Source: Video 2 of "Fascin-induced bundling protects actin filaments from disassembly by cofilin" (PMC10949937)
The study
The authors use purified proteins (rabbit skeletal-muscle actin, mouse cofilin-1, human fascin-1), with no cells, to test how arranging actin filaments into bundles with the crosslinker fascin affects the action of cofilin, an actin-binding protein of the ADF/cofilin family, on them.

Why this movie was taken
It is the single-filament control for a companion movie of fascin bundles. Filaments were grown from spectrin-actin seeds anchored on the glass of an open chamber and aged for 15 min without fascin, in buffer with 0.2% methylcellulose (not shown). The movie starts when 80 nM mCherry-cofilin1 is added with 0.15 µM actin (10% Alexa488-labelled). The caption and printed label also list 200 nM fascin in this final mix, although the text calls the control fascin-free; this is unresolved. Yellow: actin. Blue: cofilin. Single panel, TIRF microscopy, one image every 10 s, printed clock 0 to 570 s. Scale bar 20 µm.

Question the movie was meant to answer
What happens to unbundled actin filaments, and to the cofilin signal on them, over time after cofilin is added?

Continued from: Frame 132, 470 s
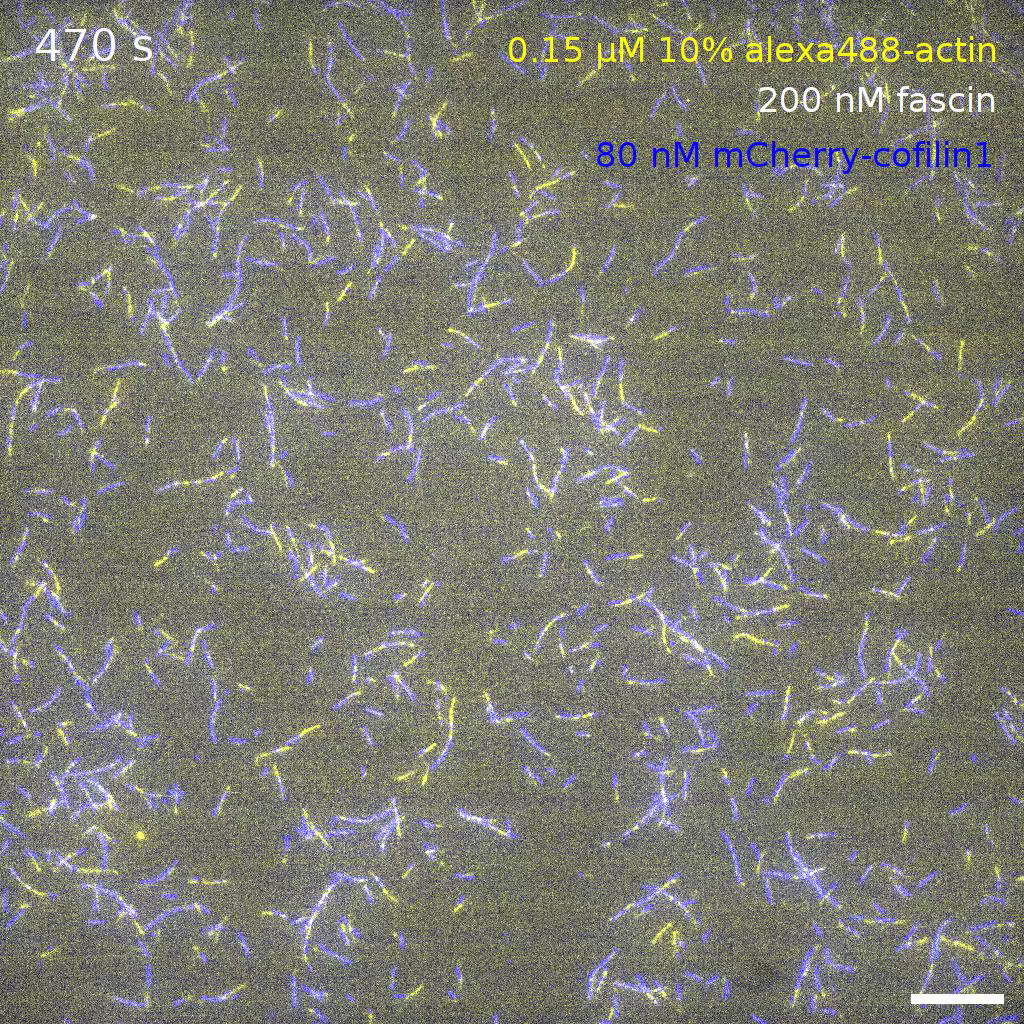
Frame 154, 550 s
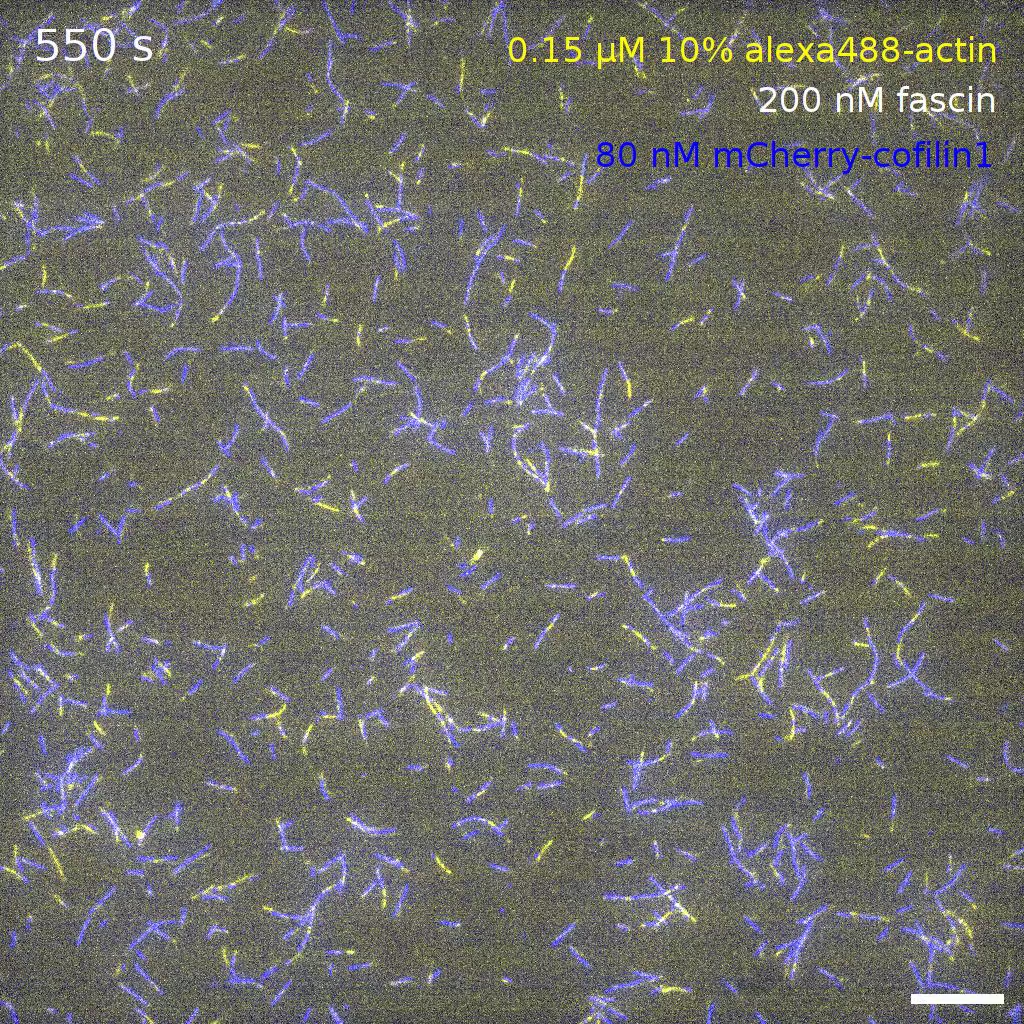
Cofilin has decorated most of the remaining lattice, and the system is changing slowly towards a population of short, mostly decorated fragments. mCherry-cofilin1 now dominates nearly all the clusters, while bright actin is left as short pieces or segments joined to decorated ones. Most fragments still measure roughly 3 to 8 µm, so 80 s more exposure has shortened them little. This supports the idea that severing slows as domain boundaries run out, and these have thinned by roughly another fifth or more. At least two mostly decorated filaments of about 20 µm can be followed through most of this interval, so they are unlikely to be chance end-to-end overlaps.

The curved mixed filament noted at 470 s can no longer be recognised. Shorter actin-rich pieces and then a mostly decorated filament occupy its neighbourhood, which fits cutting and further decoration, but exchange with moving neighbours could look the same.

The background drops abruptly between 540 and 550 s while the filaments keep their contrast, so that step is optical. The slower loss of visible filament is real, about 7% since 470 s, with fewer pieces remaining. It could be depolymerisation or fragments leaving the surface. Crossing and side-by-side pieces keep rearranging without growing into bundles, so the filaments behave as unbundled, whatever the fascin label says.

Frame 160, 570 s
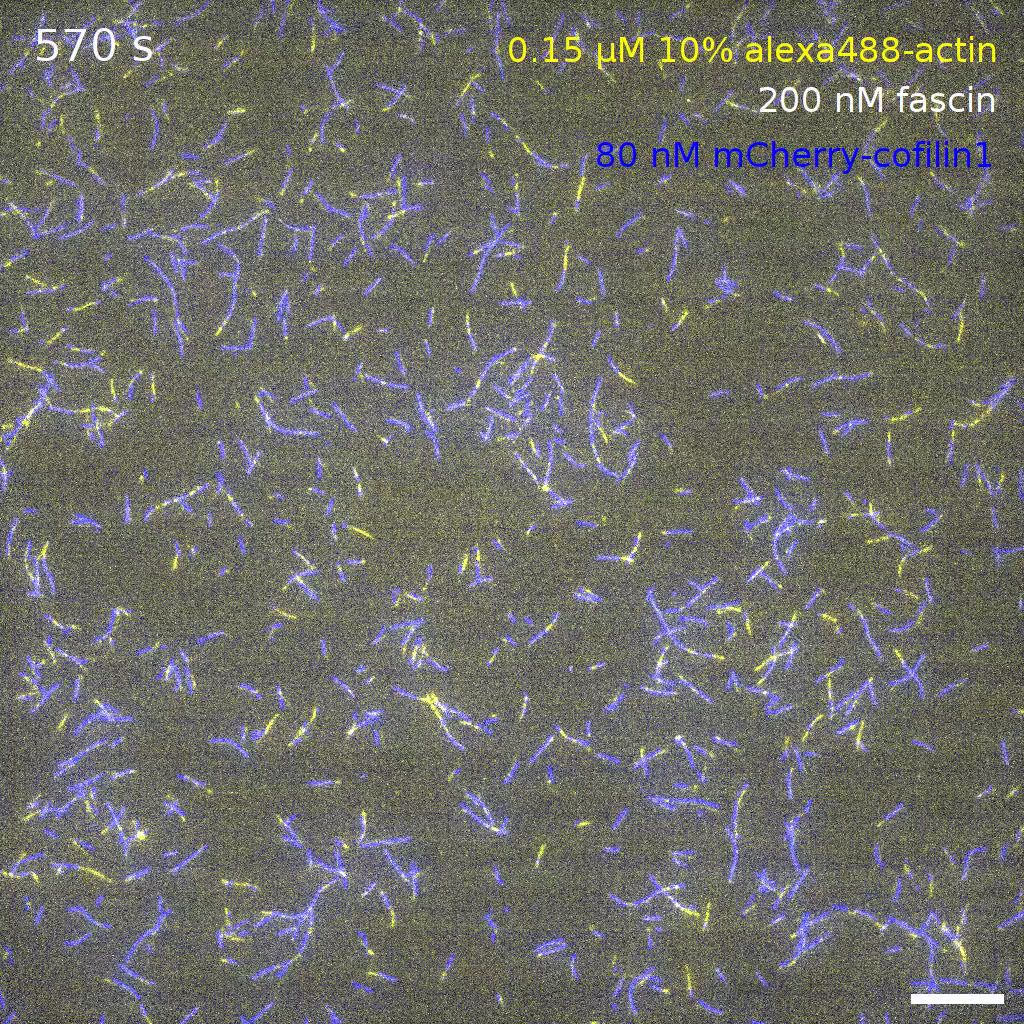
The system ends the movie close to a slow final state: short fragments mostly coated with cofilin, with no new round of breakage visible in these last 20 s. Most pieces still measure roughly 3 to 8 µm, and the decorated share and total filament length barely change. A short, nearly bare piece near the lower centre seems to persist from 550 to 570 s, turning without gaining visible mCherry-cofilin1, which fits the idea that short pieces can escape domain nucleation.

Below the centre, several filaments fan out from one actin-rich point that stays put while their arms shift, probably held by seeds or a surface contact. Heavily decorated filaments of about 20 µm also remain, as expected if saturated lattice resists severing. A still longer decorated chain appears only at 560 s and is apart at 570 s, so it was probably pieces meeting end to end, not a filament being cut.

Over 570 s, then, unbundled filaments were progressively decorated and fragmented, with severing probably slowing as domain boundaries disappeared. Pieces cross and rearrange without building bundles. Complete disassembly did not occur, but about 40% of the visible filament length was lost after 90 s, by depolymerisation, escape of fragments from the surface, or both.

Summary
This purified system shows cofilin remodelling aged, seed-grown actin filaments. At 0 s no filaments can be resolved, but by 10 s many long, flexible ones are visible, too long to have grown since the mix was added. mCherry-cofilin1 first marks sparse spots. By 90 s it forms rows of dots along actin-rich filaments, and by about 160-240 s many dots have become continuous stretches, as expected if cooperative domains nucleate, lengthen and merge.

Over the same period the filaments fragment and the tangles loosen, probably because breaks at domain boundaries free pieces from their seeds. Boundaries are most frequent at about 160-200 s, near 30 per 100 µm of filament, and fall to about half of that by the end. The average traced piece shortens from about 14 µm to about 6 µm by 390-430 s, then hardly changes, so severing probably slows as boundaries run out. Visible filament length holds until about 120 s, then falls by about 40%. At 570 s most remaining lattice is decorated, with some bare pieces and a few filaments near 20 µm. No bundles form.

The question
Unbundled filaments are progressively decorated by cofilin and break into short pieces within minutes. Cofilin marks roughly a tenth of the filament length or less at 10 s, about a quarter to a third at 90 s, half or more at 240 s and more than three quarters at 550-570 s, while filaments tens of micrometres long give way to pieces mostly of 3-8 µm. The movie answers this clearly for the overall course, but only partly for mechanism. Moving fragments and 10 s intervals hide most individual cuts. The loss of visible filament is not Alexa488 dimming, because cofilin-marked pieces are included, but it cannot be split between depolymerisation and escape of fragments from the surface.

In the companion movie, at the same nominal cofilin concentration, fascin bundles stay in place and keep their visible length to 790 s, with cofilin on a much smaller share, although loss of single filaments inside a bundle would be hidden. There, 200 nM fascin builds kinked bundles within about 5 min of growth. Nothing like that appears here, so active fascin is unlikely, though cofilin might hinder its binding. The label remains unexplained.

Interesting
1. Nearly bare short pieces persist to 570 s among coated neighbours. From about 390 s almost none of the separate pieces over 3 µm are nearly bare, whereas roughly a tenth to a quarter of shorter ones are. Short lattices may escape nucleation by chance, or some may contain younger subunits. I am fairly confident of the persistence, less of the cause. Test: repeat with filaments aged longer, or without added actin, and relate decoration to length.

2. At least two mostly decorated filaments near 20 µm can be followed for the last 80-100 s while most are short. Saturated lattice may resist severing, or these filaments may have been decorated quickly from closely spaced domains. Confidence is fairly good, because they recur in successive images, although neighbours cross them. Test: follow isolated, pointed-end-anchored filaments in microfluidics and score cuts per boundary.

3. Alexa488-actin dims locally where mCherry-cofilin1 accumulates, to less than half the brightness of bare segments late on, while bare segments stay as bright as at the start. Energy transfer or a cofilin-induced change around the dye could explain this. I am confident that the dimming is local, unsure of its cause. Test: use unlabelled cofilin and measure Alexa488 lifetime, or bleach mCherry and look for actin signal recovery.

